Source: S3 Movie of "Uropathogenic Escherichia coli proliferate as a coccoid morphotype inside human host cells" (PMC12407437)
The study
The authors infect cultured immortalised human bladder epithelial cells (PD07i) with the cystitis strain UTI89, and film live bacteria inside the host cells to study their shape, growth and division proteins.

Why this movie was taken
It follows a division protein in bacteria inside a host cell. UTI89 carries cytoplasmic mCherry (magenta), which shows the bacterial cell body, and FtsZ-mCitrine (green), a tagged extra copy of FtsZ made at a low level. FtsZ is an essential division protein, known in rod-shaped E. coli to form a ring at midcell. The host cell itself is not listed among the coloured channels. Gentamicin in the medium kills bacteria outside host cells. Single merged panel, HILO illumination, 37 °C. The printed clock runs from 0 to 90 min over 10 frames, so about 10 min apart; by the paper's convention 0 is the start of imaging, 6 h after infection. Scale bar 1 µm.

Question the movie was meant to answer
Where is FtsZ in these intracellular bacteria over time, and how does its position relate to any change in cell shape or number?

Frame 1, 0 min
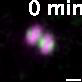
UTI89 invades bladder epithelial cells and can multiply inside them, sheltered from the gentamicin outside. To divide, an E. coli cell assembles FtsZ, a tubulin-like GTPase, into a dynamic ring beneath the inner membrane. The ring recruits the enzymes that build the septum; in rods, the Min system and nucleoid occlusion keep it at midcell, across the long axis. Cytoplasmic mCherry outlines each cell body, and FtsZ-mCitrine, a low-level extra copy, reports where FtsZ gathers. The test is whether that machinery still finds a division plane inside a host cell, where shape may differ from the usual rod.

Six hours into infection, the bacteria are a touching pair of coccobacilli, each about 1.2 µm long and 0.8 µm wide, far shorter than the typical 2–4 µm rod. They lie side by side, with their longer axes roughly parallel to the junction. One body carries FtsZ on two opposite flanks at mid-length. The brighter patch sits on its junction-facing side, about 0.2 µm inside the mCherry dip that separates the pair, and the other on its outer side. Opposed flank patches are what an early ring seen edge-on would give, so this body may already be preparing to divide. FtsZ left from a division at the junction is less likely but possible, because blur spans a good part of that distance. In the partner FtsZ is weaker, with its clearest patch on the outer flank. The two are probably sisters, but their separation was not seen.

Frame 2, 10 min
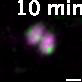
FtsZ has not yet settled at midcell: the two opposed flank patches in one body have broken up within ten minutes. Its junction-side patch is gone, and the brightest FtsZ-mCitrine is now a single spot on its outer flank, about 0.3 µm from mid-length toward one end. In its neighbour FtsZ is fainter and split between the outer flank and the side facing the junction, both near mid-length. There are still two coccobacilli of unchanged size, separated by the same mCherry dip, so no division explains the change.

If the flank patches at 0 min were an early ring, it was not a stable one. In E. coli, FtsZ in the ring exchanges with a half-time of about 8 s (PMC6193997), so ten minutes is ample for filaments to leave one membrane site and gather at another. In filamentous UTI89 released from bladder cells, FtsZ rings are known to form, fall apart and reposition (PMC9233674), so instability is plausible here too. A small roll or focus shift is the main alternative, since the neighbour's mCherry is also about a fifth dimmer. No band crosses either body, so no division plane can be called yet.

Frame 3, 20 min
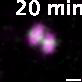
Both bodies now seem to be gathering FtsZ at midcell for a division. In the body that had the bright edge spot, that spot is gone, and FtsZ-mCitrine overlaps mCherry in a short band across the middle, with faint signal at both flanks. In its partner, FtsZ is spread across the middle from the outer flank to the junction-facing side, where it is strongest. The return to mid-length suggests that position is being specified even while the structure there is still changing.

Neither body has measurably lengthened, but each is already about 1.5 times longer than wide, with its longer axis lying within about 25° of the junction. FtsZ crosses that longer axis, so the prospective plane runs roughly perpendicular to the junction. In round E. coli lacking RodA, Min oscillation can change direction, and models of nearly spherical cells align it with the longest axis (PMC1484588); probably similar cues act here. Neither body has visibly constricted, there are still two, and blur leaves any ring provisional.

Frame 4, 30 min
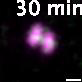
Both sisters still hold FtsZ near midcell, but neither has started to constrict. In the sister that had two opposed patches, the outer-edge patch has faded and FtsZ-mCitrine now overlaps mCherry in the body's middle, stronger on the side facing the junction. In the other, the short crossing band has become a more diffuse patch, displaced toward the outer flank. Signal between the bodies is weak and cannot be assigned to either one.

This keeps the mid-body site but weakens my edge-on ring reading, because a settled ring should keep both opposed patches unless the cell tilts. Probably FtsZ filaments are still gathering and rearranging: in E. coli they treadmill and exchange within seconds, and an early ring can stay patchy before septum synthesis begins. A small roll or focus change could give the same shift. There are still two bodies, with little clear growth, so the proposed perpendicular plane remains untested.

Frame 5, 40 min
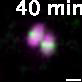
FtsZ has now gathered into a clear midcell band in one body, the strongest sign yet that it is preparing to divide. The diffuse patch near that body's outer flank has been replaced by FtsZ-mCitrine spanning the full width at mid-length, most distinct at the two flanks, as expected for a ring seen edge-on. Its partner appears less organised: a bright patch has returned at the outer edge, with paler signal reaching across midcell toward the junction.

This restores the ring reading I weakened at 30 min and supports a plane roughly perpendicular to the shared junction, across each body's longer axis. Probably scattered filaments have condensed at a site already chosen, although tilt or focus could contribute, and compression makes the band's sharp borders unreliable. Growth now shows too: the partner measures about 1.4 µm against 1.2 µm at the start, the banded body a little less, with no change in width. The band remains about as wide as the cell, neither body has clearly constricted, and there are still two.

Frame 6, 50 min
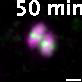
Both bodies now carry FtsZ across midcell, so the one that lagged at 40 min has caught up. In that body, the outer-edge patch has become the bright end of a band reaching toward the junction, with mCherry-rich lobes on either side. In the other, FtsZ has stayed at the same mid-length site, but the even band is now lopsided, with a bright focus on the junction-facing side and a weak patch at the outer flank.

The two bands are roughly parallel and lie nearly end to end across the junction, each crossing its body's longer axis, which strengthens the case for a plane perpendicular to that junction. Uneven rings are known in E. coli, where treadmilling FtsZ clusters leave gaps; tilt could also brighten one side. The bodies have lengthened while keeping their width of about 0.8 µm: the lagging one by about a fifth since the start, to roughly 1.5 µm, the other by less than a tenth. Growth is therefore directed along the axis that FtsZ is set to cut. The lagging body's lobes look more distinct, which could be early constriction, but FtsZ overlap alters the merged colour and its outer edge shows no notch. There are still two bodies.

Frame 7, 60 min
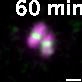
Both sisters have now drawn FtsZ into one compact, bright band at midcell, probably as their rings mature and perhaps begin to close. In the sister that lagged at 40 min, the bright outer end and pale tail have merged into a short, even bar centred in the body. In the other, the weak outer-flank patch has gone and the junction-side focus has widened into a bar across the middle. Each bar spans roughly 0.5–0.6 µm, less than at 40–50 min, with an mCherry lobe on either side.

In E. coli, FtsZ filaments condense into a tighter ring, which then shrinks as septal wall synthesis pulls the envelope inward. A shorter, brighter band fits either step, and blur could also merge two flanks into one bar. The near-synchrony fits sisters born together. The perpendicular plane is now well supported in both, but without a clear mCherry notch constriction stays provisional; there are still two bodies.

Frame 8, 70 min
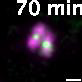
FtsZ has now closed down to a small central spot in one sister, the best evidence so far that its ring is constricting. In the body further along, the bar of roughly 0.6 µm has shrunk to about 0.35 µm and stayed centred at mid-length. The mCherry lobes on either side look more separate, with a hint of a waist at the outer flank. Loss from one end would have left an off-centre remnant, so inward closure fits better. In *E. coli*, septal wall synthesis draws the membrane and its FtsZ ring inward together, and FtsZ starts to leave before the cytoplasm is sealed; the smaller, slightly dimmer spot could reflect both.

Its sister is probably a step behind: FtsZ is still bright and about 0.5 µm across, slightly toward the junction-facing side, with a paler edge outward. This favours the closing-ring reading over simple condensation, mainly in the first body. A spot this small is near the blur limit, and the lobes remain joined, so there are still two bodies.

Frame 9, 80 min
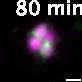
The body whose FtsZ had closed to a spot has probably reached the last step of division, because FtsZ has left its division site. The small central FtsZ-mCitrine spot is gone and only pale signal remains between the lobes. The two mCherry lobes look rounder, and the dip between them is about as deep as at 70 min. This supports the closing-ring reading, but departure of FtsZ does not by itself show a sealed septum. In E. coli FtsZ leaves midcell before the inner membrane fuses (PMC6193997), and in another movie of this study FtsN stays bright at the site after FtsZ has faded. A faint FtsZ patch at the outer edge of one lobe could be freed subunits on the membrane, though it is near background.

The other body now follows the same course. Its FtsZ has shrunk and dimmed to a narrower focus between two lobes, with a shallow mCherry dip, and pale signal spreads along one lobe's junction-facing side, probably as subunits leave the ring.

The four lobes form a compact cluster, as expected when both bodies are cut roughly perpendicular to their junction. Bands in place by 40–50 min and one site cleared by 80 suggest that assembly to release takes roughly 30–40 min here. I count at least two bodies, probably three, becoming four.

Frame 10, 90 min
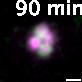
The second body has now released its FtsZ too, so both have probably completed or nearly completed division, leaving a cluster of four small, rounded lobes around a dim centre. Its narrow FtsZ focus is gone, as the first body's was by 80 min, so the two releases came within about 10 min of each other. The mCherry dips do not add proof: the one in the first pair is shallower than at 80 min and the one in the second pair has nearly vanished. Since new septa should not fade, the cluster has probably turned or shifted in focus.

FtsZ-mCitrine is now diffuse, stronger overall, and uneven. One lobe of each pair carries more, about 1.3–1.6 times its partner's relative to mCherry: one on its side facing the cluster centre, the other as a weak inner patch and a broader outer-edge arc. In the second pair the same lobe was already richer before its ring dispersed, so this is not simply unequal sharing at release, and depth could exaggerate it. Subunits are probably recycling toward new sites, but no new ring can be called. The faint edge patch at 80 min did not persist; it was noise or short-lived.

Overall, FtsZ bands preceded a rise from two bodies to probably four, with each plane roughly perpendicular to the shared junction; blur still hides whether every septum is sealed.

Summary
UTI89 multiplies inside bladder cells by using FtsZ, which polymerises under the inner membrane, marks the division plane and recruits septum-building enzymes. Here the bacteria are coccobacilli only about 1.2 by 0.8 µm, yet the marking still works. At 0 min there are two touching bodies, and one already holds FtsZ-mCitrine on opposite flanks at mid-length, possibly an early ring. That pattern did not last: from 10 to 40 min FtsZ broke up and regathered patchily, with focus or tilt changes possibly contributing. By 50 min both bodies carried it across midcell, perpendicular to their shared junction, and by 60 min it formed compact bars about 0.6 µm wide. At 70 min it had shrunk to a central spot of about 0.3 µm in one body, where mCherry dipped and a waist hinted. FtsZ left that site by 80 min and its neighbour's by 90 min, leaving probably four small bodies. In other *E. coli*, FtsZ leaves midcell late in constriction, before the inner membrane fuses (PMC6193997), which explains this order.

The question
Partly answered. FtsZ gathers at midcell, across each body's longer axis (provisionally at 20 min, clearly in one at 40 min and in both at 50–60 min). Meanwhile each body lengthens by roughly a fifth to a quarter by 60 min, to 1.4–1.5 µm, at nearly constant width. FtsZ then contracts as mCherry separates into lobes at the same sites (70–80 min), and disperses as two bodies become probably four (80–90 min). Position therefore predicts where each body divides. Ring structure and sealing are unproven: the mCherry dips are shallow, especially in the second body, and at 90 min they weaken. In another movie of this study FtsN stays at the site after FtsZ has faded, so loss of FtsZ need not mark the end of division. The birth of the starting pair was not seen, so neither a full cycle time nor alternation of planes can be claimed. One pair cannot show how typical this is, and localisation alone does not show that FtsZ is required.

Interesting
1. Two planes perpendicular to the shared junction packed the bodies into a compact cluster. In the study's FtsN movie the bodies instead divide in a row, so this geometry is not a rule. In its MinD movie, MinD swings from side to side in short bodies and can change direction. Min oscillation along the longest axis, nucleoid position or host confinement could set the plane. I am fairly confident of the geometry, not the cause. Test: follow MinD, FtsZ and nucleoids together in 3D through two divisions, in wild type and *min* mutants.

2. The body with the clearer band at 40 min was not the first to finish; its neighbour's FtsZ closed first (70–80 min). Septum synthesis, rather than ring assembly, may set the timing. Confidence is low to moderate, since tilt affects how clear a band looks. Test: follow FtsZ with FtsN, as the study does at 10 min steps, but at 1–2 min intervals in many pairs.

3. FtsZ-mCitrine looks unequal among the daughters at 90 min, by about 1.3–1.6 times relative to mCherry. In one body the richer half was already richer at 60 min, before the ring dispersed. Unequal content could stagger the next divisions. Confidence is low, because depth and display clipping could mimic it. Test: measure total fluorescence in z-stacks, normalise to mCherry and track the next cycle.

